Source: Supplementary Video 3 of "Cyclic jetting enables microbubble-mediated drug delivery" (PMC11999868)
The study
The authors drive single phospholipid-coated gas microbubbles with ultrasound while they touch a layer of cultured human umbilical vein endothelial cells (HUVECs) grown on a thin plastic membrane. They film from the side to study how bubbles move, how the cells respond and whether a model drug enters the cells.

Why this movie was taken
It is one example of a bubble of 3 µm resting radius in contact with a cell, given one ultrasound pulse (1 MHz, 175 kPa, 20 cycles, ramped amplitude). It is a single bright-field, side-view panel with no fluorescence; the model drug, propidium iodide, is in the medium but its signal is imaged separately. In the set-up, bubbles float up against the cells, and the ultrasound comes from below. Recording is at 10 million frames per second, 0.1 µs per frame, from 0.1 to 20.0 µs on the printed clock (in µs), so one ultrasound cycle lasts about 10 frames. Field of view 40 × 40 µm (0.16 µm per pixel).

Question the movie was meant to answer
How do the size, shape and position of the bubble change during the pulse, and does the neighbouring cell change?

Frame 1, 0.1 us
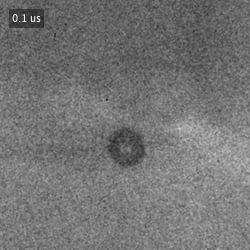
A single gas microbubble rests beneath an endothelial monolayer, buoyed up against the cells so that its phospholipid coat touches a HUVEC's surface. In a blood vessel, this cell type lines the wall as a thin barrier, its plasma membrane backed by a cortical actin network, and a membrane-impermeant molecule such as propidium iodide stays out while that membrane is intact. The gas core is far more compressible than water or cytoplasm, so a megahertz pressure wave makes the bubble swell and shrink each cycle while barely compressing the cell. The lipid coat lowers surface tension, slows gas loss and adds its own elasticity and viscosity. The experiment asks whether that motion stays spherical or breaks into shape modes or jets near the cell, and whether the resulting stresses deform or perforate the membrane.

For now the bubble appears to be at or near rest: it is round, about 6 µm across, matching the stated 3 µm radius, and its dark rim and lighter centre are what gas refracting the light would produce. The ramped drive has not visibly moved it. The cell above shows only as faint, uneven shading, because unstained cytoplasm nearly matches the medium optically, so the exact contact line and any slight indentation cannot be resolved.

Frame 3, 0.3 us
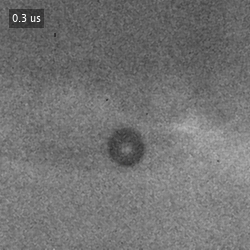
The bubble and the endothelial cell have not visibly responded yet: over 0.2 µs, about a fifth of one acoustic cycle, the bubble stays round, about 6 µm across, and in the same place against the monolayer. Either the wave has not reached it or the first, weakest part of the ramp moves its wall by less than about one pixel (0.16 µm); these frames cannot separate the two. The clearer dark rim reflects lower image grain, not a change in the gas or its lipid coat.

The faint shading of the HUVEC layer also keeps its outline, so there is no sign that the membrane is being pushed or pulled. This interval therefore serves as a resting baseline for the bubble's size, shape and position. Buoyancy and any adhesion to the cell surface are probably the main forces holding it there.

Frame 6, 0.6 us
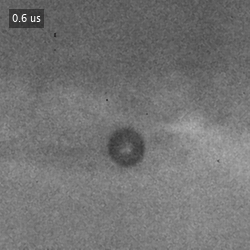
The bubble and the endothelial cell are still at rest to within what can be resolved. The bubble remains round, about 6 µm across and seated in the same place, and the faint shading of the HUVEC layer keeps its outline. The record now spans half an acoustic cycle, and any half cycle of a steady 1 MHz oscillation must include a peak or a trough. If the wave has already arrived, its effect on the bubble's radius is therefore probably below about one pixel, roughly 5% of that radius. A delayed arrival would look the same.

The steady size also fits a lipid-coated gas core that loses no measurable gas on this timescale, since dissolution is normally far slower. With no visible wall motion, there is no evidence yet of the bubble pushing or pulling on the cell membrane. Active cell responses, such as cytoskeletal remodelling, would in any case be much too slow to appear here.

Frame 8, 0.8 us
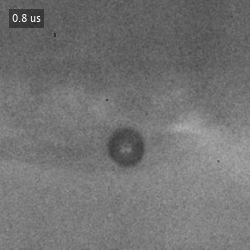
The bubble and the endothelial cell still show no lasting response: the bubble ends this 0.2 µs round, about 6 µm across and in the same place beneath the HUVEC layer, whose faint shading is unchanged. A slight apparent widening along the way reverses within one frame and is no larger than the uncertainty of the blurred edge, so it cannot be counted as an oscillation.

Slow build-up would be expected here. A free gas bubble of 3 µm radius has a natural frequency close to 1 MHz, and its coat and the nearby cell shift that value somewhat. A bubble driven near resonance stores energy over successive cycles, so a ramped pulse should enlarge its motion gradually. Either that build-up has barely begun or the wave has yet to arrive. The cell membrane therefore shows no visible mechanical loading.

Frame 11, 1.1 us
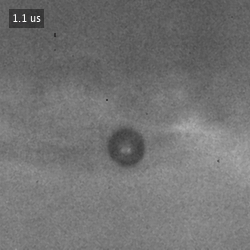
The bubble is still not visibly driven, and the endothelial cell above it is not visibly loaded. The record now spans one full acoustic period, so a wave already at the bubble would have both compressed and expanded its gas. Yet its edge stays within about a pixel of where it was and its centre does not move, so any oscillation is still below what can be resolved. A delayed arrival and a very weak first cycle of the ramp both remain possible.

Earlier notes called the bubble round, but it looks slightly longer toward the cell than along it, by a little under 10%. This is steady from 0.8 to 1.1 µs, so it is not an ultrasound-driven shape mode; because surface tension should keep a resting bubble this small nearly spherical, blur or refraction near the cell is the likelier cause.

The HUVEC layer's faint shading varies only with image grain, giving no sign of indentation.

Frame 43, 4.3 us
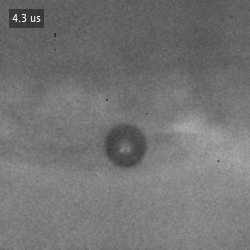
The bubble is now driven by the ultrasound, so the endothelial cell is probably feeling alternating push and pull once per microsecond. The gas first responds visibly at about 2.4-2.5 µs, swelling by only 3%, then shrinks by about a tenth by 3.0 µs. The next cycle is already larger: about 7.4 µm across at 3.5 µs and about 4 µm at 3.9 µs. This growth from one cycle to the next is what a ramped drive near resonance would give. Most of the shrinkage takes about 0.2 µs, as expected when inrushing liquid squeezes the gas, and the bubble is back to about 7 µm by 4.3 µs.

The bubble is nearly round when large, but at 3.9-4.1 µs it is about 13-20% longer toward the cell than along it. This exceeds the 6-7% resting offset and comes with the cycle, so it is probably real: the cell and plastic membrane may restrict inflow from above, letting the sides close faster. No jet is resolved.

The HUVEC shading shows no lasting change; smaller membrane deformation or pores could go unseen.

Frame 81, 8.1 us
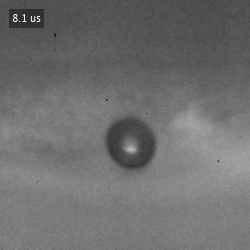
The bubble's oscillation has grown well beyond its earlier level, as expected from a ramped drive feeding a nearly resonant gas core, and the endothelial cell is probably being pushed and pulled harder. The bubble now swells to about 10.5 µm across at 7.5 µs, compared with 7.3 µm before, then shrinks to about 4 µm by 7.9 µs. Most of that collapse takes 0.2 µs, with the wall moving at roughly 10 m/s, and the rebound is just as abrupt.

The bubble also changes shape during the cycle. It is longer toward the cell at 7.1 µs, wider along the layer at 7.5-7.7 µs, and oblique after collapse. The sides therefore move farther than the cell-facing and opposite walls, supporting confinement by the cell, though a growing shape mode could contribute. No jet is resolved.

Its centre has shifted under 1 µm, mainly along the layer. The HUVEC shading has also changed, but illumination may explain this, so lasting cell deformation remains unproven.

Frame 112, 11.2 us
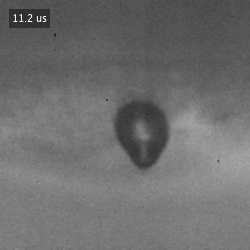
The bubble has lost its near-spherical oscillation and grows a lobe on the side facing away from the endothelial cell. The lobe appears as the gas collapses and rebounds at 9.9-10.0 µs. At 10.5 µs the main body is about 11 µm wide and carries a 3-4 µm bud. By 10.9 µs the gas has collapsed into a narrow chain pointing toward the cell, with its outermost piece nearly or briefly pinched off. The bud swells again with the main body and is drawn into a smooth pear by 11.2 µs.

The bud lasts through a whole acoustic cycle, so it does not by itself show alternation. Other signs do suggest it: the bubble is almost round at full size at 8.5 µs but about 6% flattened at 9.5 µs, and its cell-facing wall gains about 1 µm between those two peaks after gaining almost nothing in the cycle before. A shape mode running at half the drive frequency, known from driven bubbles, would do this, so instability now seems likelier than confinement alone. A lobe folding inward can launch a jet toward the cell; the pale axial streak at 11.2 µs might be one, or just refraction.

The expanded main body sits over 1 µm nearer the cell and has drifted along the layer. The HUVEC shading shows no clear indentation or pore.

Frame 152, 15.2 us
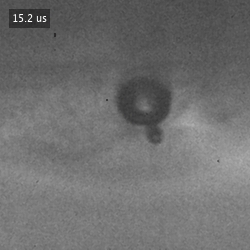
The bubble is now driven toward the endothelial cell in steps and begins to split. It reaches its largest size, almost 12 µm across, at 12.5 µs. It then collapses at 12.9 µs and re-expands about 2 µm nearer the cell, with its far side flattened and faint structure inside the gas at 13.0-13.1 µs. A far wall driven inward, perhaps as a jet toward the cell, would explain this; in other microbubbles under lower-frequency focused ultrasound, repeated jetting came with the same sudden, intermittent translation [PMC6863384]. No jet is resolved here.

At 14.5 µs the bubble is about 11 µm across with a small bump on its far side; by 14.9 µs it has collapsed to about 5 µm and a 2-3 µm gas fragment has pinched off that bump. By 15.2 µs the regrowing pieces touch. The bubble is flatter at 13.5 µs than at 12.5 or 14.5 µs, so alternation at half the drive frequency probably accompanies the fragmentation.

At equal width, the cell-facing wall lies about 3.5 µm farther forward than at 11.2 µs; radiation force and attraction to the boundary may add to the collapse steps. From about 13-14 µs a faint dark line slopes from the shading beside the bubble toward its wake. It may be the HUVEC's edge drawn inward, although the membrane is unlabelled and no pore is visible.

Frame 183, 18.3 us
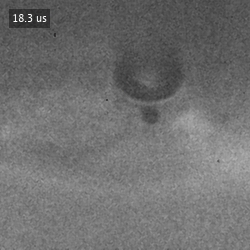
The bubble is being driven farther into the space it shares with the endothelial cell, and most of this advance comes in abrupt steps at collapse. It shrinks to a faint smudge at 16.8 µs and to an axial trace at 17.8 µs; each time it reappears within 0.1 µs almost 3 µm closer to the cell. Such lurches would fit asymmetric inflow, probably including a liquid jet toward the cell, but no jet is resolved.

By 18.3 µs the bubble is over 10 µm wide, yet its far wall lies almost 4 µm nearer the cell than at 15.2 µs. The 2-3 µm fragment follows and starts shrinking while the main bubble is still large, as expected of a smaller gas body. Both pieces persist at matched phases (17.3 and 18.3 µs), so fragmentation is lasting. The half-frequency alternation has not gone, however: the main bubble reaches about 10, 11 and again 10 µm across at 15.4, 16.4 and 17.4 µs.

The cell-facing wall fades into the dark band above the HUVEC shading, about 10 µm beyond where that wall first rested; the band may be the plastic membrane. The faint sloping line beside the bubble's path stays in place behind it, so the cell's edge has probably been deformed. Deep indentation or even penetration is plausible, but membrane rupture cannot be seen.

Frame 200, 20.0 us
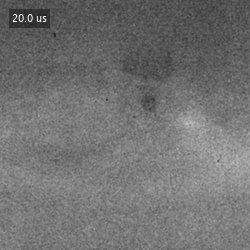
The bubble is still cycling against the endothelial cell as recording ends, with slightly weaker swings and a slower advance, probably because the pulse is ramping down. It reaches about 10.5 µm across at 18.5 µs and just over 9 µm at 19.4 µs. Part of that fall is probably the cycle-to-cycle alternation already seen, since 17.4 µs also gave a small peak, just under 10 µm; comparing like with like leaves a drop of about 5% over two cycles. At matched phases, 19.0 and 20.0 µs, the bubble is about 8 µm wide and its far wall is less than 1 µm nearer the cell.

The fragment is pushed about 0.5 µm away from the cell as the main bubble swells, and the two touch late in each cycle, from about 18.6 µs and again from 19.3 µs. At 18.8 and 19.8 µs the gas almost vanishes. After each collapse a gap opens and the main gas returns as a faint patch nearer the cell. This repeated parting fits asymmetric inflow from the far side, perhaps as a jet, which is still unresolved.

The HUVEC's boundary remains hidden where it meets the gas, but the sloping line beside the bubble's path is still there at 20 µs, as a deformed cell edge would be. These frames show neither a pore nor drug entry, nor whether the cell recovers.

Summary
A lipid-coated gas microbubble floats against an endothelial cell and turns ultrasound pressure into local mechanical stress, because its gas is far more compressible than cytoplasm. It stays about 6 µm across until about 2.4 µs, then oscillates once per microsecond. It swells to about 7.4 µm at 3.5 µs, 10.4 µm at 7.5 µs and almost 12 µm at 12.5 µs, with slower expansion and collapse within about 0.2 µs. That build-up fits a ramped drive near resonance.

Near-spherical motion then fails. A lobe on the side away from the cell appears at 9.9-10.0 µs and merges back by 11.2 µs; a later bump there pinches off at 14.9 µs as a 2-3 µm fragment that keeps touching the main bubble and parting from it. The main gas body moves about 7 µm toward the cell by 15.2 µs and about 13 µm by 20.0 µs, mostly in steps at collapse, the clearest at 12.9, 16.8 and 17.8 µs. Radiation force and asymmetric inflow, perhaps with jets, probably drive it. Swings decline slowly after 16.4 µs, while recovery of bubble or cell lies beyond the recording.

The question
The movie answers the bubble half clearly and the cell half only partly. The bubble's diameter nearly doubles, from 6 µm at rest to almost 12 µm at 12.5 µs. Its shape goes from nearly spherical (4.3 µs) to lobed (10.0-11.2 µs) to fragmented (14.9-20.0 µs). Its position shifts toward the cell and about 3-4 µm along the layer. The HUVEC is probably deformed: the gas moves into the space it should occupy, and from about 13-14 µs a faint dark line slopes from the shading beside the bubble toward its wake and stays to the end. The same study's movie of another 3 µm bubble at 160 kPa, captioned as porating the cell and opening a tunnel through it, shows a similar sloping edge and an even longer advance. Here the membrane is unlabelled, and no definite jet, pore or drug entry is visible.

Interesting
1. The bubble's behaviour alternates every second cycle. At full size it is nearly round at 8.5, 12.5 and 14.5 µs but flattened by about 6-10% at 9.5 and 13.5 µs, and from 15.4 µs its peak width goes large and small in turn (10, 11, 10, 10.5, 9 µm). This supports a half-frequency shape mode alongside fragmentation, since width and outline, unlike the single kymograph line, do not depend on drift. Confidence is moderate: the lobe disturbs the 10.5 µs peak and blur affects height. Decomposing the contour into modes over repeated bubbles would test it.

2. The roughly 13 µm advance exceeds the few-micrometre thickness usual for spread HUVECs, and the gas ends level with a dark band about 10 µm beyond its resting near wall. The bubble may push the cell and plastic membrane together, cross the cell, or start below a gap. In living vessels driven at 1 MHz, but at 0.5-3.5 MPa with millisecond pulses, bubbles do cross the wall [PMC10945333]. The displacement is secure, but its explanation is not. Labelled plasma membrane and a marked plastic film would separate these.

3. Doubling the diameter quadruples the bubble's surface area, more than a lipid coat is likely to cover, and pinch-off creates further surface. Fluorescent lipid coats have appeared torn during expansion in other driven bubbles [PMC5501608]. The coat here probably ruptures too, and lipid may be shed onto the cell. This is plausible but unseen. Fluorescent coat lipid imaged before and after the pulse, alongside propidium iodide, would show whether lipid transfer accompanies uptake.

